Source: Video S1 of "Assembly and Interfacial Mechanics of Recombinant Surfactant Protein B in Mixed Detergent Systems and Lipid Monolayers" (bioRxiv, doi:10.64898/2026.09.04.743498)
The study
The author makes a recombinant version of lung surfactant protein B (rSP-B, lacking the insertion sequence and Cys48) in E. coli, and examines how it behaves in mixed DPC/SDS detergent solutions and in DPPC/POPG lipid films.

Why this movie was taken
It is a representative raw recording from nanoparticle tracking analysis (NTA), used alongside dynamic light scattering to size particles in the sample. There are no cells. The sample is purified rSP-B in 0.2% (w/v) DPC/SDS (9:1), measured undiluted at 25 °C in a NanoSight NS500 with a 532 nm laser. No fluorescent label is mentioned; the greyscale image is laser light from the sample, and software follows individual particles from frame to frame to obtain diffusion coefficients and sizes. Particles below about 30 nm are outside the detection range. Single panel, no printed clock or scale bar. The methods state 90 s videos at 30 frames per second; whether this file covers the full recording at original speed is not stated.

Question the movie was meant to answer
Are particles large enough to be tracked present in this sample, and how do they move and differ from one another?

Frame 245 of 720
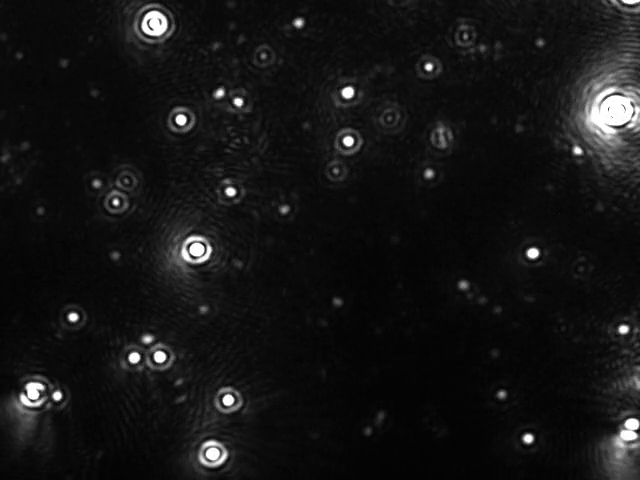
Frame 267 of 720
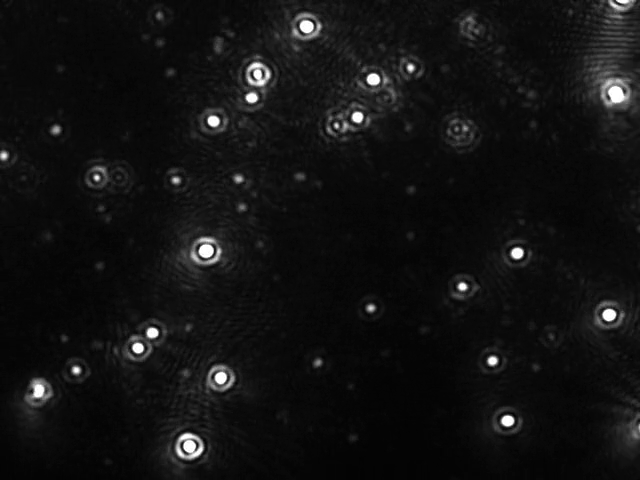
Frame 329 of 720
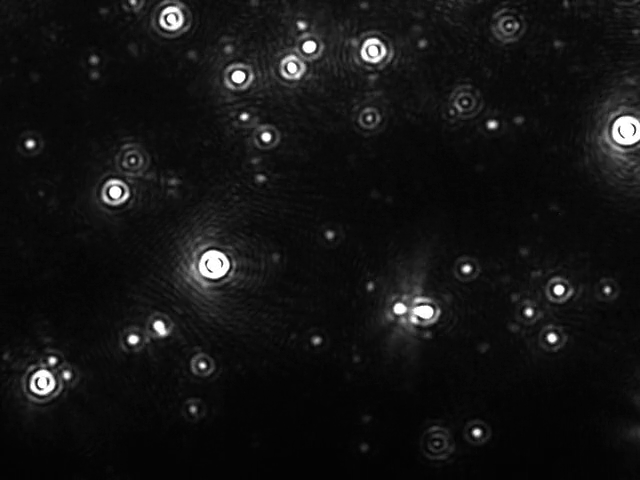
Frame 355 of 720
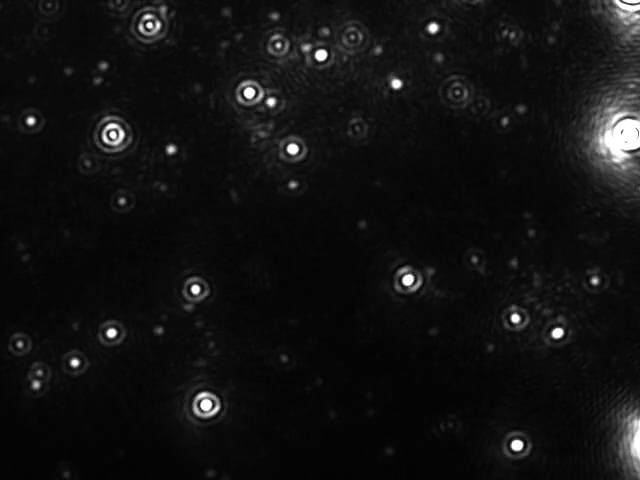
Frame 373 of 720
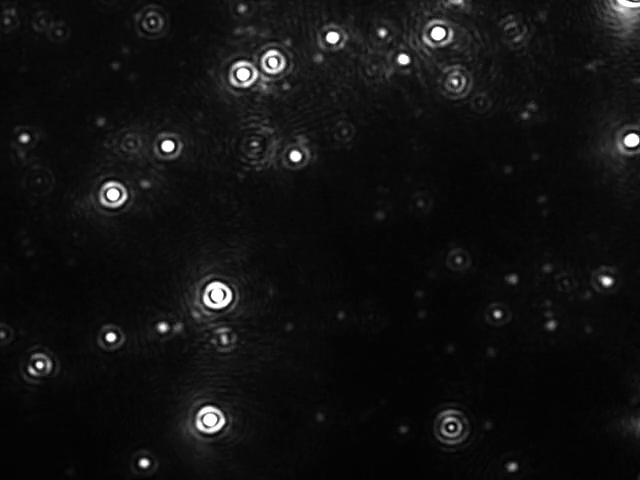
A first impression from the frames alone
One composite scatterer makes a fast straight run, slows, and then reverses while neighbours do not follow. Seen (notes and frames 329-355): a multi-spot scatterer travels inward with steps several times the typical one, decelerates, and drifts back. Established: at this scale inertia is negligible, so a force or flow must act throughout the run and change sign for the reversal. Inference: a flow pulse at another depth, heating or radiation pressure on an absorbing or very large assembly, or a bubble or contaminant are all possible. Because it was a single event on one object, a property of that object or its depth is more likely than chamber-wide flow.

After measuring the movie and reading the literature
One rod-like object runs straight, then stops
In a laser video of detergent-protein particles that otherwise only jiggle, one object shaped like a short rod (1 event, 1 movie) crosses a large part of the field at steady speed, long axis along its path, while its neighbours stay put, then stops and drifts slowly back; a swimming bacterium in the sample is the simplest explanation, but its identity was not tested.

What cannot be settled comes first. This is one object in one movie, with no second recording and no test of what the object is. Two tests that a clean 'swims and backs up' story needs came out weak: heading and body axis turn together only through a common trend (detrended p=0.26), and the slow return is partly shared by neighbours.

What is seen is still unlike anything else in the recording. A dim object enters near the lower right at frame 313. It shows two bright lobes about 25 pixels apart, which later shorten and merge, as a tilting rod would. It covers 264 pixels in ten two-frame steps, at 27.7 +/- 1.7 pixels per step to frame 331. It does not slow gradually, as first reported; it stops within about three steps. Its axis lies on average 8 degrees from its heading. Among 4,390 overlapping ten-step windows from other tracks the largest net displacement is 93 pixels, and a search for straight runs found only this one.

Neighbours do not share the run: 131 displacements at 40-150 pixels show no forward motion, and those at 110-150 pixels lean slightly the other way. A planted control shows that about 10% co-movers would have raised the match rate visibly. On the return the object moves 5.3 pixels per step and neighbours 2.3 +/- 0.8 in the same direction, so only about 3 pixels per step is its own.

The reader's inference that a property of the object or its depth is responsible is supported for the run. The reader did not list self-propulsion, which I think likeliest. An externally pulled rod should drag near neighbours by roughly 2.6-3.5 pixels per step; -0.5 +/- 1.0 was measured, although depth is unknown. Speed does not follow brightness, which counts mildly against light-driven force. With an inferred pixel of 0.14-0.16 micrometre and real-time playback, the rod is 3.5-4 micrometres long and moves at about 60 micrometres per second. A run, pause and slower opposite motion is familiar in pseudomonads (PMC4659942). I put a motile microbe at 0.53 and any self-propelled body at 0.65. Harsh detergent, one event and no resolved cell stand against it; SDS-tolerant pseudomonads exist, but DPC tolerance is untested here.

The paper calls the video Brownian motion and plots no directed motion. Its 5-6 micrometre DLS peak is assigned to noise. One such object would barely change the size histogram. Sterile-filtered and detergent-only NTA recordings would decide.

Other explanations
1) Flow at the same depth. For: moves passive bodies, can align rods. Against: 131 neighbour displacements at 40-150 px show no forward motion; fewer than about 10% co-movers are compatible. For the slow return only, local drift is a real contributor (2.3 of 5.3 px/step). As cause of the run 0.04.
2) Flow at another depth. For: object is dim at 313, so depth may change. Against: its lobes are sharp like neighbours', and no other visible particle joins over 264 px. Depth was not measured. 0.10.
3) Radiation pressure, heating or thermophoresis. For: very bright object; would act on it alone. Against: speed is 26-30 px/step whether flux is 102-127 or 254-385 (r=-0.27); it stops at flux 331-441. Not decisive: recorded flux is saturated and not a measure of absorption. Published NTA laser convection acts on all particles and out of plane (PMC8478152). 0.10.
4) Chemically self-propelled detergent or protein particle. Also force-free; no known fuel; 1 such object. 0.08 (inside the self-propelled 0.65, with other non-living swimmers at 0.04).
5) Bubble, sedimentation or debris. Against: elongated body, stop, no fixed direction. 0.04.
6) Imaging or linking artefact, or two independent particles. Against: both lobes give separate automatic tracks of 10-11 points at fixed spacing. 0.02. Unidentified 0.05.

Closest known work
Nearest opened: PMC4659942, 3D tracking of bacteria; P. putida shows reversals, pauses and two run speeds, E. coli averages 40 um/s. Same: fast run, pause, slower opposite motion. Differs: identified cells in motility medium and many tracks; here 1 unidentified object in detergent.
PMC3909247 (opened): P. aeruginosa, run and reverse with slowing at the turn. Differs as above.
PMC12173485 (opened): model of run-reverse swimmers; quotes average marine speeds around 100 um/s.
PMC8478152 (opened): laser convection in NTA, all particles, out of plane; here one object, in plane.
PMC5681903 (opened): Pseudomonas resisting 2.5-10 g/L or more SDS; no DPC, no NTA.
PMC13507449 (abstract only): P. putida swimming modes.
Left as new: only that such a run appears in this NTA recording. Searches for swimming contaminants in NTA videos returned no direct report; that is a limited search.

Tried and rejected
Gradual deceleration: rejected. Alternating stride: centroid artefact. Axis and heading steering together beyond a common trend: not shown (detrended p=0.26). Clean active reversal: not shown, neighbours drift 2.3 +/- 0.8 px/step the same way. My earlier argument that brightness is low at full speed and high at the stop: narrowed, flux is also high (254-385) through most of the run, so only 'speed does not depend on flux' remains. Launch from the bright object at the right edge: not shown, true start is out of view or focus. Second swimmer: largest other excursion, 93 px in 10 steps at 625-645, is one round spot moving in one direction; possibly a fast diffuser, not counted and not excluded. Two-lobed images as proof of a swimmer: rejected, lower-left and lower-right doublets do not run. Track statistics crashed once, redone. Lobe positions were seeded by eye and then refined; both lobes were also found automatically.

